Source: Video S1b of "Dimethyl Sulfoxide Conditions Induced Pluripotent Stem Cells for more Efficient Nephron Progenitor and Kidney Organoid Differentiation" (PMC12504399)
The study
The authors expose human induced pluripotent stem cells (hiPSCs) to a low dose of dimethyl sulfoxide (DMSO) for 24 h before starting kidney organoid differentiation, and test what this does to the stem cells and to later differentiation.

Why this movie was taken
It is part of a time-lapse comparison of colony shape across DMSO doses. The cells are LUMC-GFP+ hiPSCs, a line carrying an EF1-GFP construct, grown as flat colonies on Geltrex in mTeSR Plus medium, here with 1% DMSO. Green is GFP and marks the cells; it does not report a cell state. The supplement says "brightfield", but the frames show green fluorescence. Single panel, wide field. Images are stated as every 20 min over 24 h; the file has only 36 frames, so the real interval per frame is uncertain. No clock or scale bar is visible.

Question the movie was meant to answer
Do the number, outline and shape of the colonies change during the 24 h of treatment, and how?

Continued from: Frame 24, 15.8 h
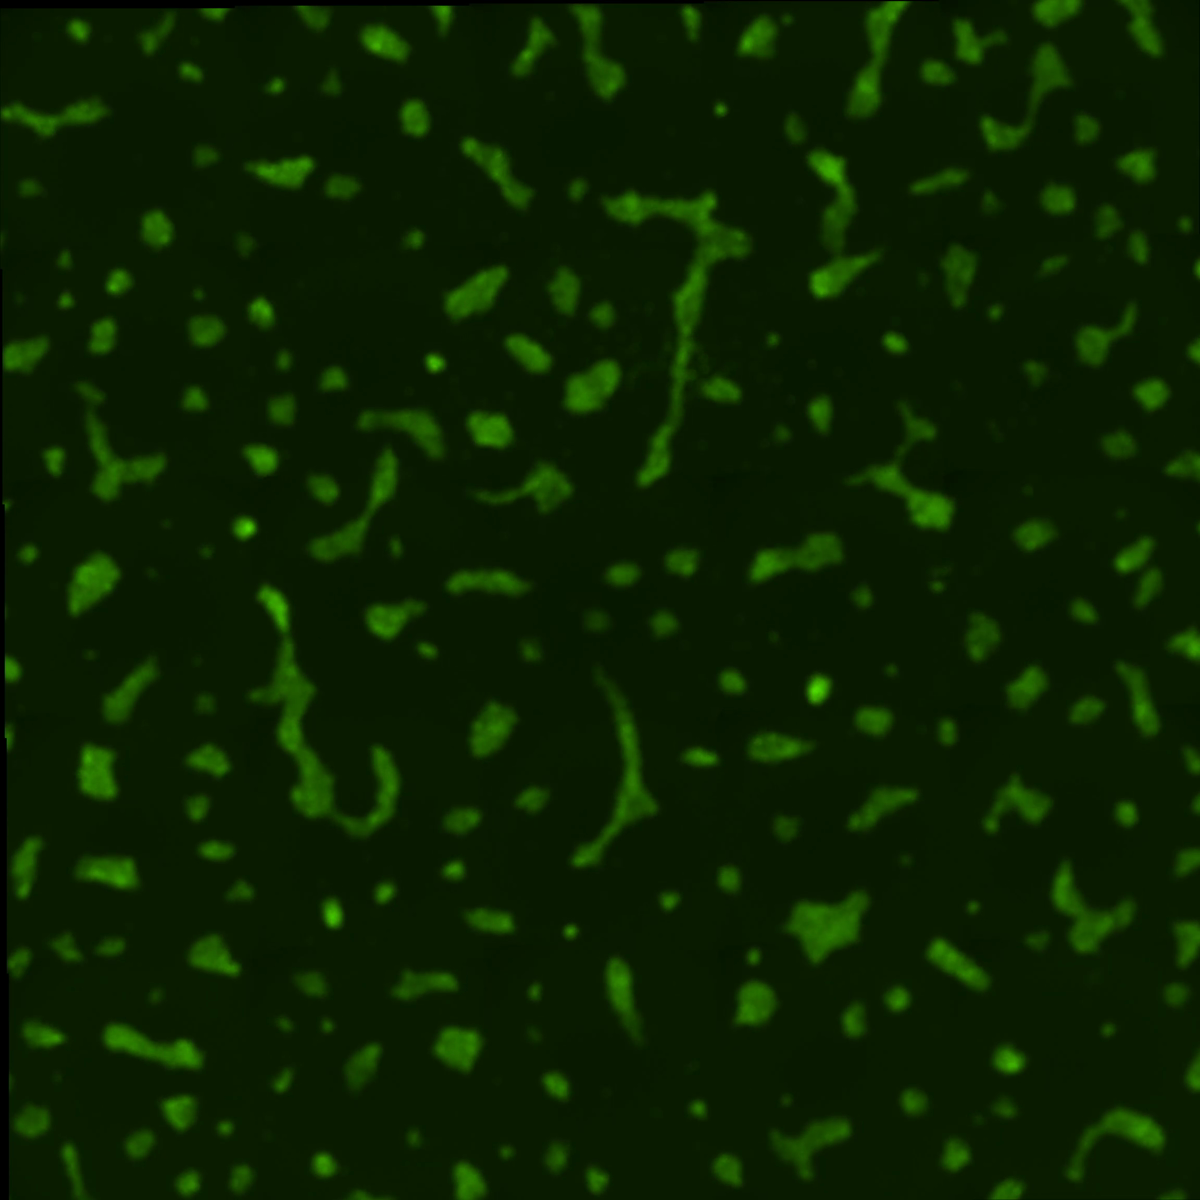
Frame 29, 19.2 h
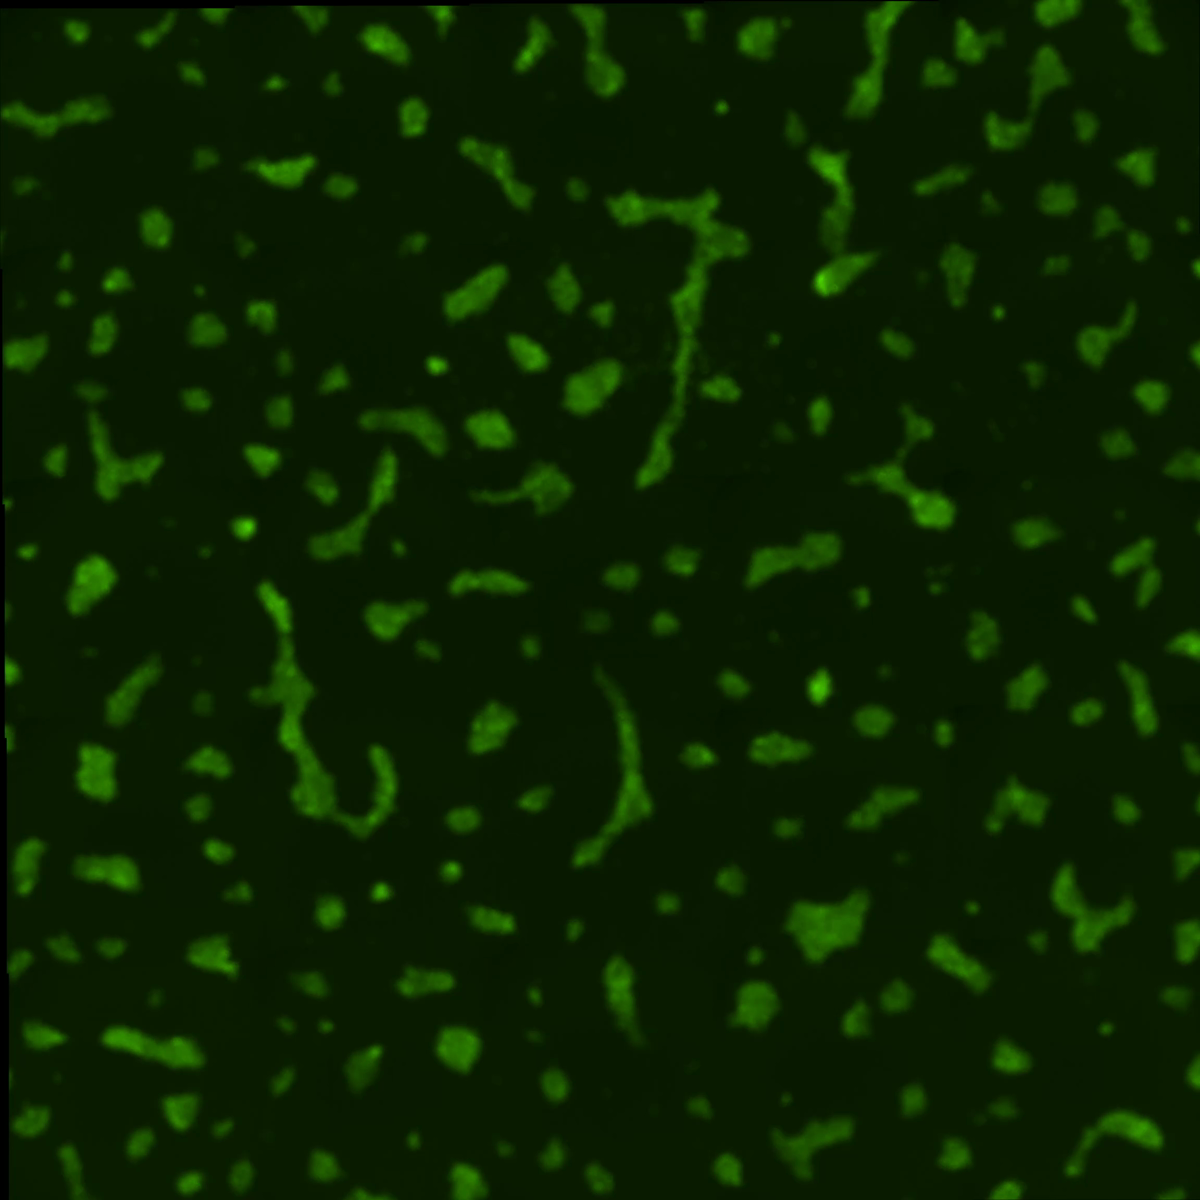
Most of the remaining compact islands now let go of their rounded form, at different times but mostly in the same direction. The bright island below the hooked end of the long left-hand colony holds until about 16.5 h, then widens by roughly a quarter and dims steadily by 19.2 h. Islands at upper right and lower right also widen and dim. Such a mound probably flattens as its edge regrips the Geltrex, since widening comes with dimming, whereas growth alone would not dilute the signal. The brightest island right of centre also goes on widening slowly.

Two small neighbours of that left-hand island go the other way, becoming smaller and brighter, but they are exceptions: only about one small island in fifty shrinks by more than a tenth, against a third that expand. Each island seems to set its own timing within a shared return to spreading. Near the right edge, two small pairs come close enough to touch, probably as their margins crawl outward. Large colonies keep their layout and widen a little, consistent with stable anchorage. Covered area gains about 6% and total GFP a similar amount, so division probably contributes to the expansion alongside flattening.

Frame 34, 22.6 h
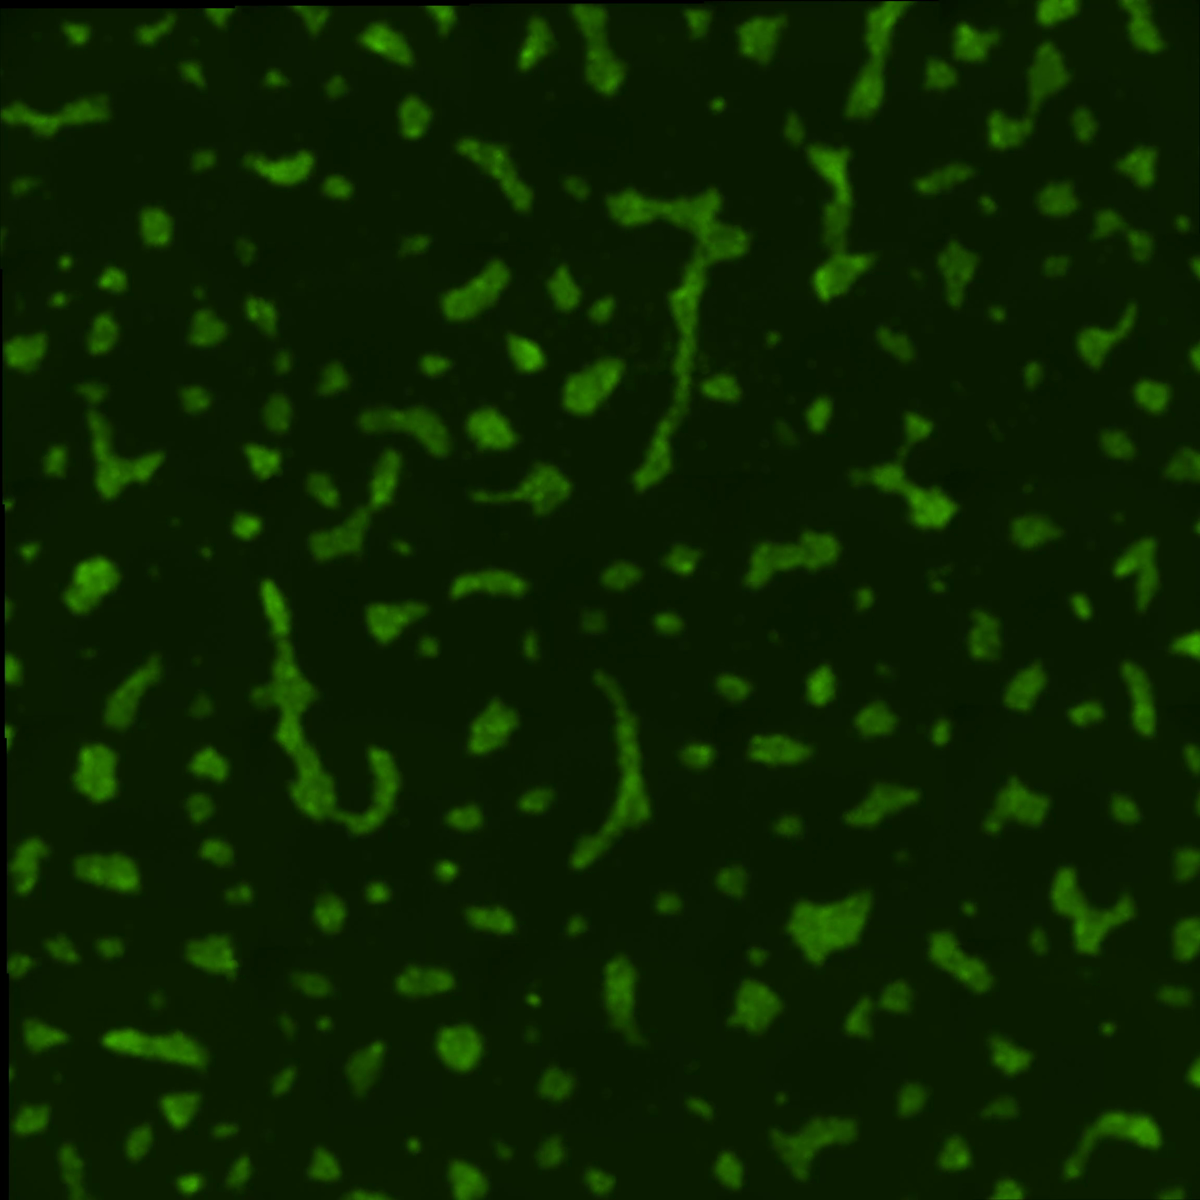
Flattening now reaches the most persistent mounds. The bright island right of centre widens by about a fifth and loses about a quarter of its peak signal, completing a slow descent already under way, so it was late to spread rather than permanently rounded. The small island above the long left-hand colony starts later, dimming and widening by about 21.9 h, and one left of mid-field becomes a dim oval. The bright knob below the narrow upper-right colony also levels out in part, probably as adhesion to Geltrex overtakes tension. Focus is nearly the same at both ends of the interval, so blur does not explain these changes.

Spreading margins also let neighbours meet: near the right edge, two slender colonies join into a V by about 22.6 h, lowering colony number without loss of cells, if the contact holds. Contraction continues locally, as a tiny island in the lower middle shrinks and brightens. Large colonies keep their layout. Covered area is now about 20% above the start, so 1% DMSO has not prevented spreading. It has delayed it, because untreated colonies reach a gain of nearly half by the same frame while 2% DMSO colonies are still slightly below their start.

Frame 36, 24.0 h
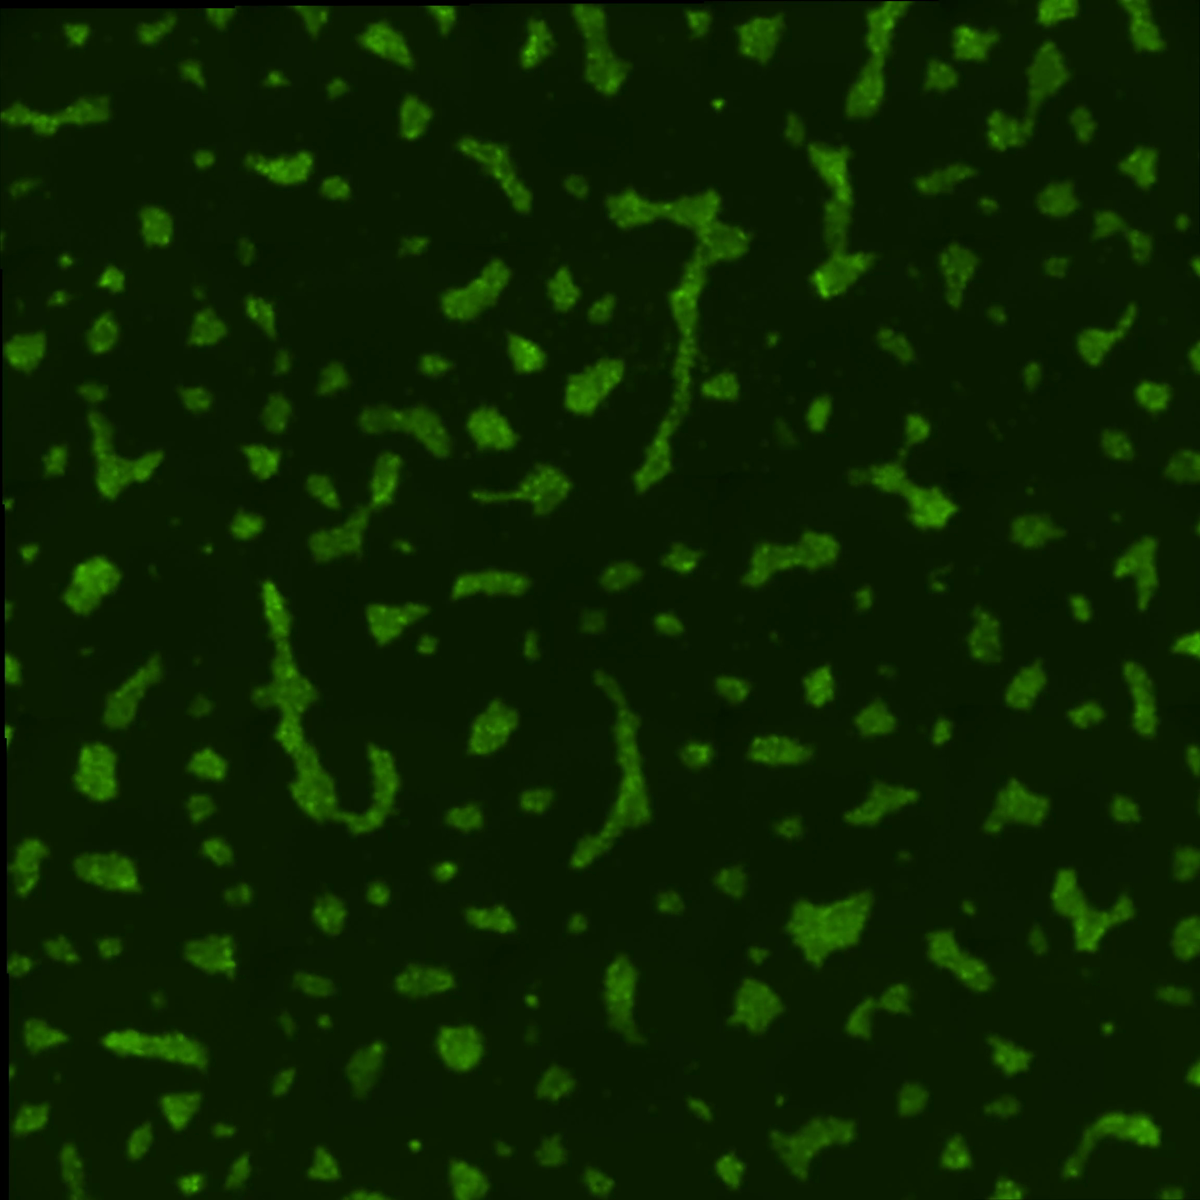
The colonies end the day with spreading slightly ahead of contraction and most outlines barely changing over the last 1.4 h. The V-shaped colony near the right edge fills in between its arms, so its earlier contact now looks more like stable fusion, probably as cells move into the notch and E-cadherin junctions mature. In the lower right, two neighbouring colonies appear linked by a thin bridge, though sharper focus is partly revealing a faint link already there. A small bright island above the long left-hand colony dims and broadens slightly. Bright points now visible inside many colonies could be rounded or brighter cells, but the focus change rules out reading them as new.

Over 24 h, colonies contract, then spread again while total GFP rises by about half from its early low. Covered area ends about 21% above the start, against about 51% in the untreated well and no net gain with 2% DMSO. Untreated colonies dip only briefly and stay irregular, so early contraction, rounding and delayed spreading follow the dose, whereas growth itself occurs in all three wells. With one field per dose this is a strong association rather than proof.

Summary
The hiPSC colonies behave as cohesive sheets whose shape probably depends on actomyosin tension and cell–cell adhesion on one side, and grip and crawling on Geltrex on the other. At 0 h many are angular or branched, with concave edges and thin bridges. Contraction dominates first: covered area falls by about 15% to a low near 3.4 h, small islands round up and brighten, probably because cells pack into taller mounds, and weak bridges snap, including the mid-field link by about 4.1 h. The gap inside one long colony closes. Area then recovers from about 5.5 h, regains its starting value soon after 12 h and ends about 21% above it. Islands flatten at different times, fastest between 12.3 and 15.8 h; the brightest island right of centre widens slowly from about 14 h. Spreading margins then make contacts, such as the V near the right edge, which fills in by 24 h. Large colonies keep their general layout but lose thin arms and notches. Total GFP rises by about half from its early low, so growth accompanies flattening. Times assume the 36 frames span 24 h; at the stated 20 min interval they would span about half that.

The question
Yes for outline and shape, less so for number. Ragged colonies become smoother and rounder until about 9 h, then broaden, and at 24 h many edges are irregular again, though with fewer long arms. Bridges break early (1.4 to 6.2 h, another by 13.7 h), and contacts form late, so separate pieces fall only slightly, from about 205 to 190. The untreated well dips by about 4%, hardly rounds, grows by about 51% in area and drops from about 195 to 162 pieces as neighbours merge. The 2% well contracts by about 30%, stays rounded longest and ends near its starting area. Contraction, rounding and delayed spreading therefore follow the dose. One field per dose, and doses inferred from file order, leave this as a strong association.

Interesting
1. Contraction is dose-ordered and reversible with DMSO presumably still present. The cells may adapt, or the drop may follow the change of medium plus solvent. I am confident of the pattern, not the cause. In other work, human pluripotent colonies are ringed by a contractile actin fence anchored by large edge adhesions (PMC6802214); image these during treatment, with traction force imaging and a myosin inhibitor.

2. Small and large colonies lose the same fraction of area, about 13–14%, yet small ones round up while large ones keep their layout. Geometry and the number of attachments may decide the shape change. Concave regions also fill in: the arched colony in the lower right half shortens by 12.3 h and becomes a solid patch by 24 h. I am fairly sure of both. Cut the edge by laser and compare recoil by colony size.

3. GFP signal grows by a similar amount in all wells while covered area does not, so DMSO seems to change packing more than growth. In other hPSC lines, a 24 h, 2% DMSO treatment enriched G1 without a significant change in total cell number (PMC6291069). My confidence is moderate, because GFP per cell may change and the brightest 2% colonies saturate. Count nuclei and measure EdU uptake and cell death.

